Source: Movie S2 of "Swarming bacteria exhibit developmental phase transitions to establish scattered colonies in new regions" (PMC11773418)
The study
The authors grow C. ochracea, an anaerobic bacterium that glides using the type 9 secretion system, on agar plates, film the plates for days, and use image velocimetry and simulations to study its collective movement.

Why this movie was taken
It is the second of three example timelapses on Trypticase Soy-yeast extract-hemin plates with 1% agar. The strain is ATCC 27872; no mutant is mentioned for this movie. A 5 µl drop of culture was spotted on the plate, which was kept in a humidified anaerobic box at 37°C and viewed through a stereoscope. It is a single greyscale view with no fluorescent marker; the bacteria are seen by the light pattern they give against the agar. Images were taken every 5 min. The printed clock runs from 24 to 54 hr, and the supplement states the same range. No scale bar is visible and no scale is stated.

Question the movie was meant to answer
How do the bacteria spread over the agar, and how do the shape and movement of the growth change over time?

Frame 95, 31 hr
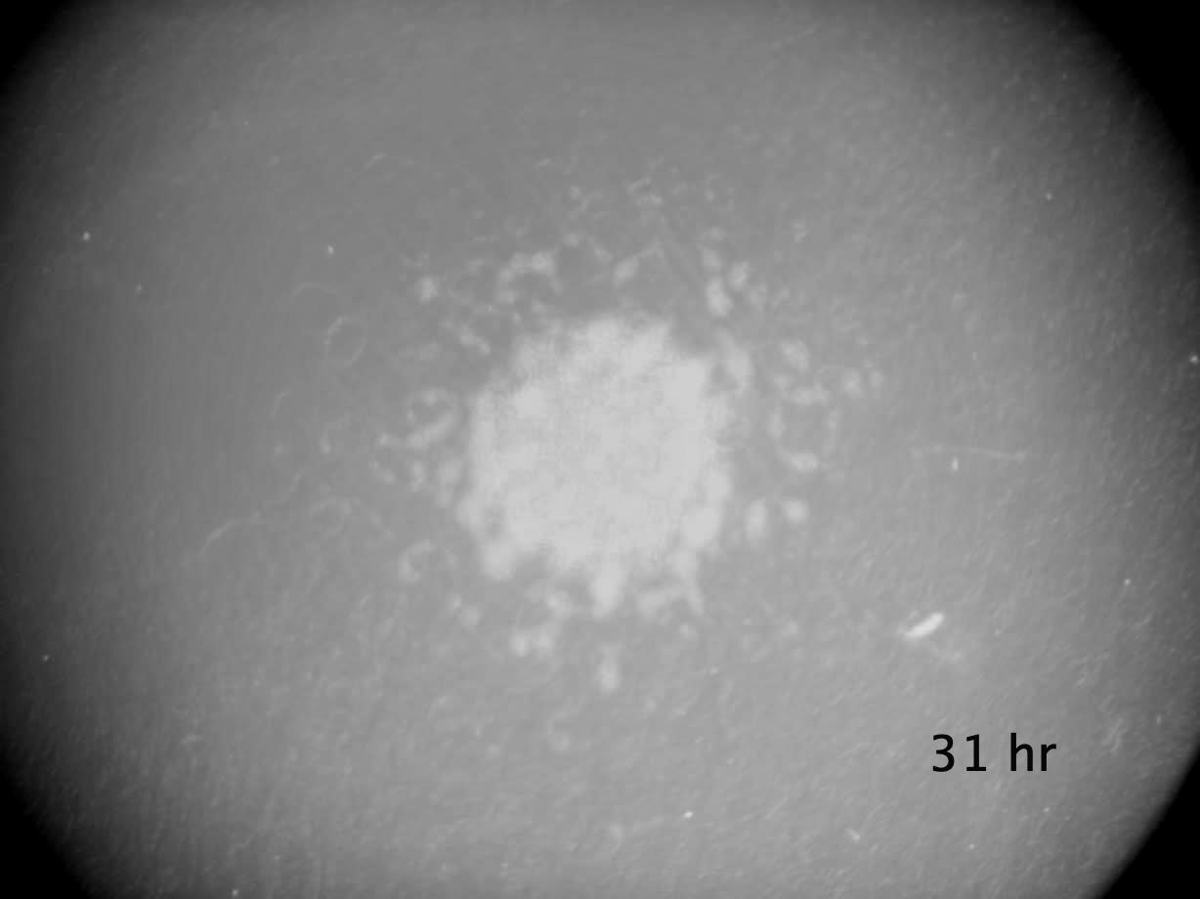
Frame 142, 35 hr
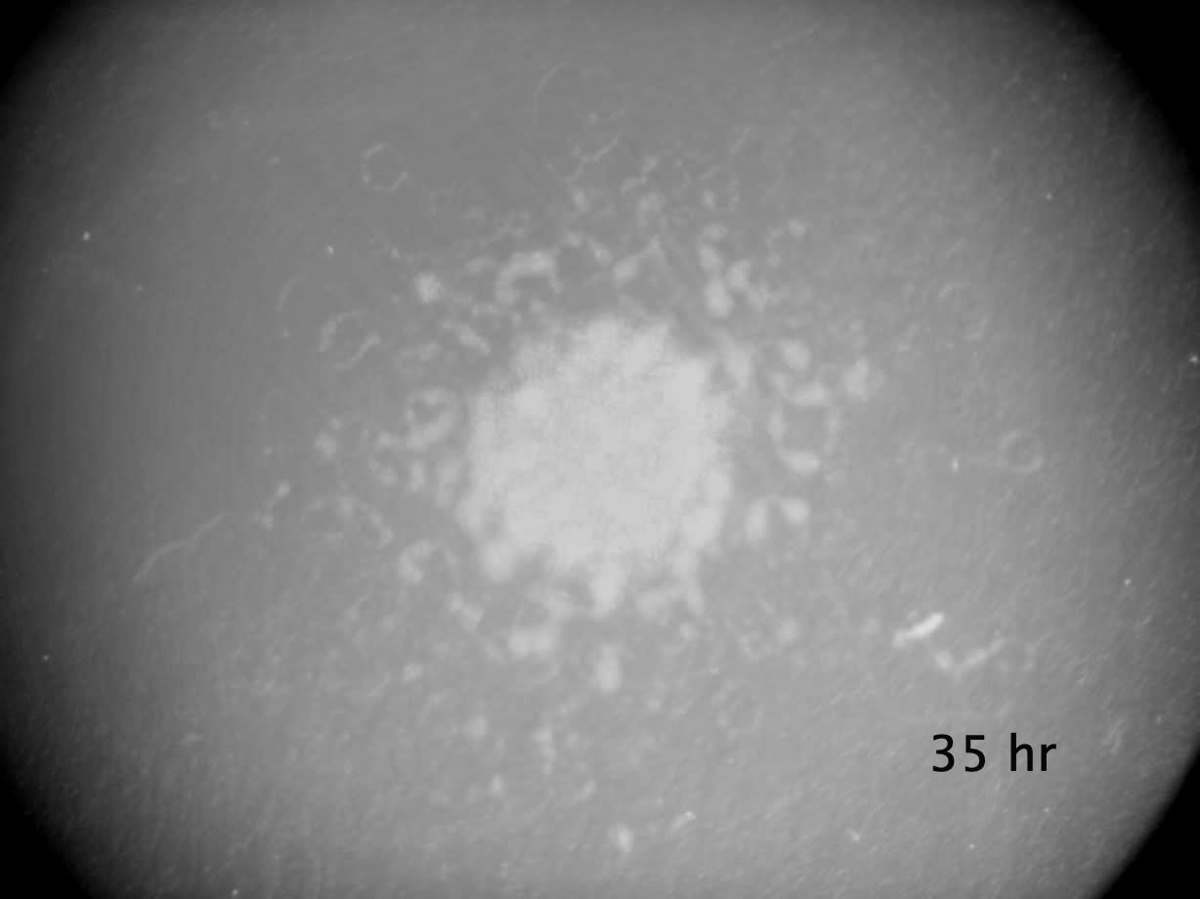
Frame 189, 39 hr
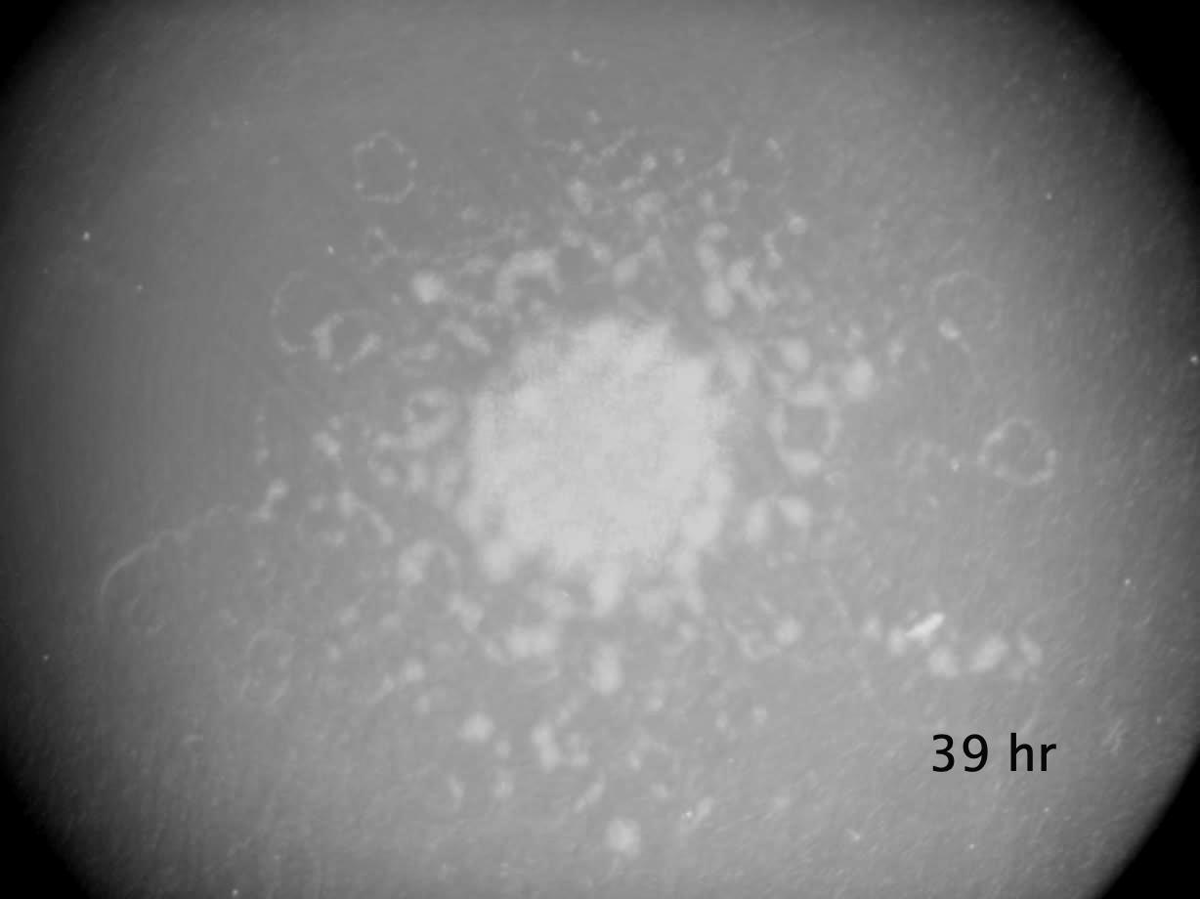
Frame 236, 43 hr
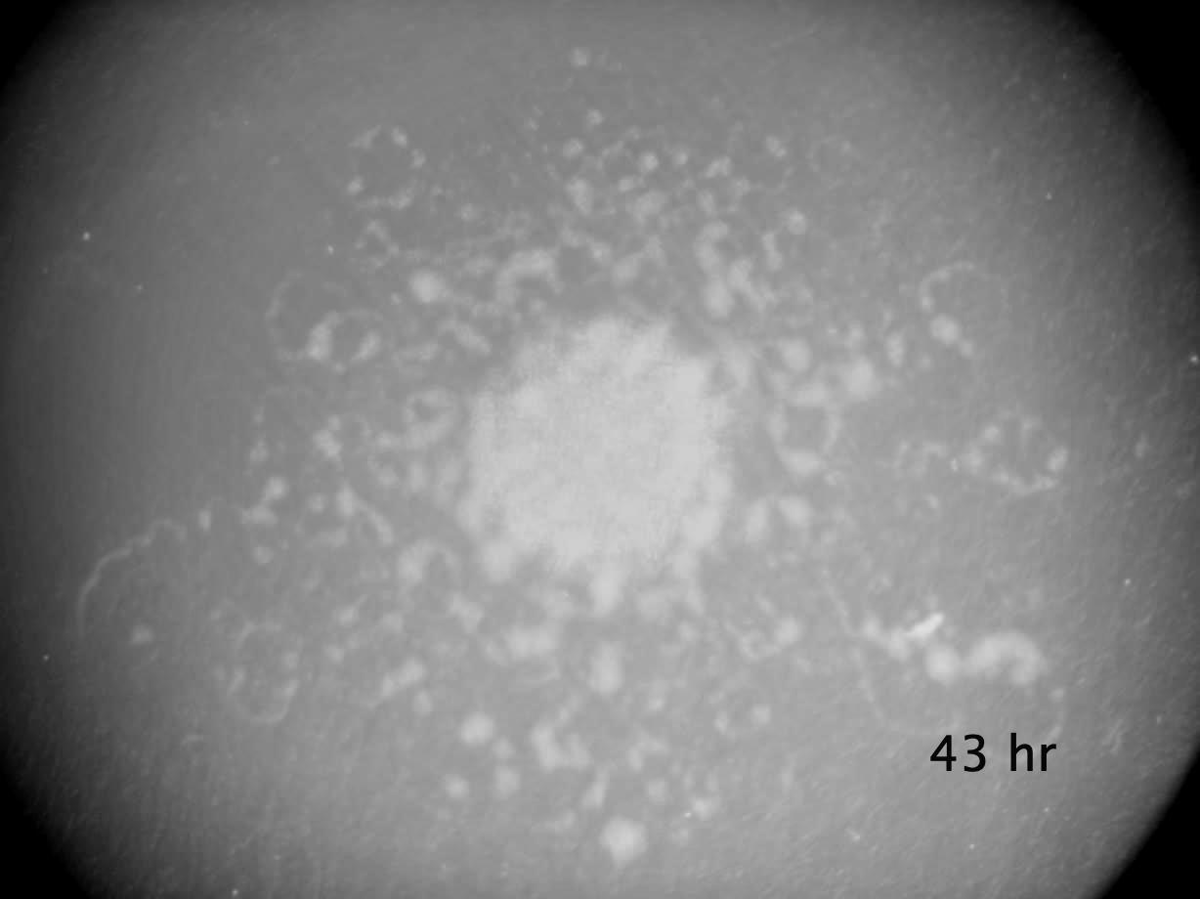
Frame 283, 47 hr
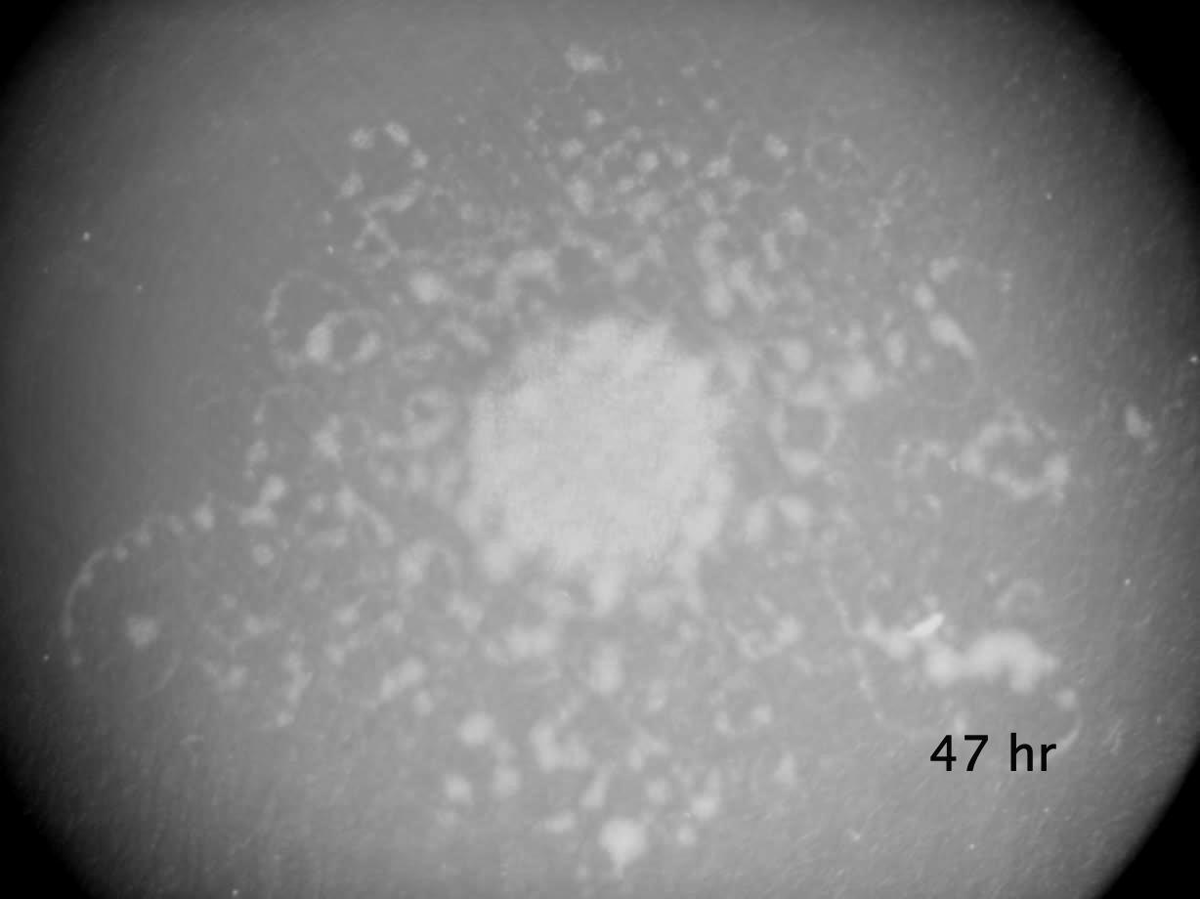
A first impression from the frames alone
Strands on opposite flanks bend or coil in the same sense. Seen: the straight strand coils to the left of its outward course and the long strand on the opposite flank also hooks left. The earlier measurements in the notes give a slow counterclockwise creep of brighter stretches on young rings, which fades as clumps fix. Opposite flanks sharing one handedness argues against a drift of the plate or a uniform gradient. Established: related gliding Bacteroidota show left turns and counterclockwise vortices. Inference: a chiral single-cell motor is scaled up into colony architecture, while the density pattern drifts much more slowly than the rods probably do.

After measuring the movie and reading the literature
Colony rotation bias is real; strand handedness unproven
Two striking strands on opposite sides of this gliding bacterial colony both bend left, and some rings drift slowly counterclockwise, but short bent pieces are split evenly, ring drift is not clearly one-sided across three colonies, and the paper already reports the counterclockwise bias in this one.

Capnocytophaga ochracea spreads from its mother colony as thin fronts, strands and rings that later fix as clumps. The first reader saw strands on opposite flanks bend in one sense and proposed a chiral colony.

Three tests were needed: a bend count, ring rotation in replicates, and a mutant or mirror control. The first came out even here: 58 of 118 short pieces bend left, 28 of 57 long ones. The second did not repeat clearly: of 25 rings chosen by eye, 15 creep counterclockwise (p=0.42); 8 of 10 in this movie, 3 of 9 in S1, 4 of 6 in S3. The third cannot be run with these files. Many pieces are arcs of expanding rings, so the bend count is a blunt test of strand tips; a tip tracker failed.

What is seen is real. The plate is still. The right strand's tip buds, curls left and closes into a widening ring; the left strand is a sideways-sweeping front whose outer end also turns left. Bright stretches on the right ring creep counterclockwise at about 0.4 degrees per frame, roughly 5 degrees per hour, then slow; while the ring was still closing the first reading went the other way. Another ring matches that rate, a third is slower, and an older one is still. Whole-field flow, sign-checked on synthetic rotations, has a small counterclockwise excess: ratio 1.17, 71 of 105 tiles. S1 and S3 have smaller ratios, 1.08 and 1.02, and their long pieces lean left, 39/61 and 55/87. S1's two largest strands hook left.

The best reading is a weak counterclockwise bias, varying between plates, over mainly outward expansion. Whether it makes the hooks is open: chance selection and local steering fit about as well. A chiral motor as cause is untested.

The supported part is already printed. For this timelapse the paper counts 6059 counterclockwise against 3258 clockwise values; for timelapse 1, 3884 against 3054; for timelapse 3, 47488 against 47186. My ratios rank the same way. A review describes counterclockwise swarms in C. gingivalis and left-turning Flavobacterium cells; another paper describes circles budding from circles. What is left is a handful of left hooks and fading ring creep, suggestive in this colony, not a rule. A tip-by-tip count with a view from below would decide.

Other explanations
1. Chance or selection of striking strands: about 40% for the hooks. For: 58/118 and 28/57 in the same movie. Against: S1's two largest also left; pooled 122/205.
2. Local steering by empty agar, moisture, texture or neighbours: about 25% for the hooks. For: fronts and rings expand into open areas, and the left hook is a sweeping front. Against: a uniform gradient would not bend opposite flanks in one rotational sense. Untested.
3. Uneven growth along rims mimicking rotation: about 35% for the creep. For: bright stretches become clumps; the authors' arrows look mainly radial; 15/25 CCW overall. Against: 5 CCW, 0 CW above 0.05 deg/frame in this movie.
4. Plate drift or splicing: under 2%.
5. Mirrored view: about 10%; would reverse absolute handedness, not the shared sense. The setup photo shows a stereoscope above a plate in a box, while the supplement speaks of 'imaging through the denser agar'.

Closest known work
Nearest: PMC11773418 (source, opened). Same movie, same CCW bias by velocimetry. Left as new: only the left hook of named strands and the fading creep of some rings, neither upheld as a general rule by my counts.

PMC9127263 (review, opened, passages): Capnocytophaga gingivalis swarms in a CCW vortex; Flavobacterium johnsoniae cells turn left at the colony edge and form CCW plates. Same sense; other species and scale.

PMC10434198 (opened, passages): C. gingivalis circles propagate from the edge of an earlier circle, like a ring budding from a strand; no handedness in the passages read.

PMC12239597 (opened, passages): F. johnsoniae motor mainly CCW, reversed by a GldJ truncation that abolishes swarming.

PMC8223929 (Nakane 2021): tried, not openly available; known through the review. PMC8561393 (E. coli colony chirality): seen in search, not opened.

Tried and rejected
Tip tracker found one track and missed visible strands: not evidence. First ring detector was too permissive, missed the right ring and reached no replicate; its 71/120 CCW (p=0.055), 49/79 for 'expanding' circles (p=0.042), came largely from non-rings and is not used. The stricter detector recovered the right ring; rings were then picked by eye. Left strand as a tip trail: rejected. Drift and splicing: rejected. Authors' vorticity sign error: not seen; my calibrated sense agrees. My earlier statement that three of four rings creep CCW does not generalise. Missing: tip-only handedness count, mirror view, mutant, single-cell tracking.

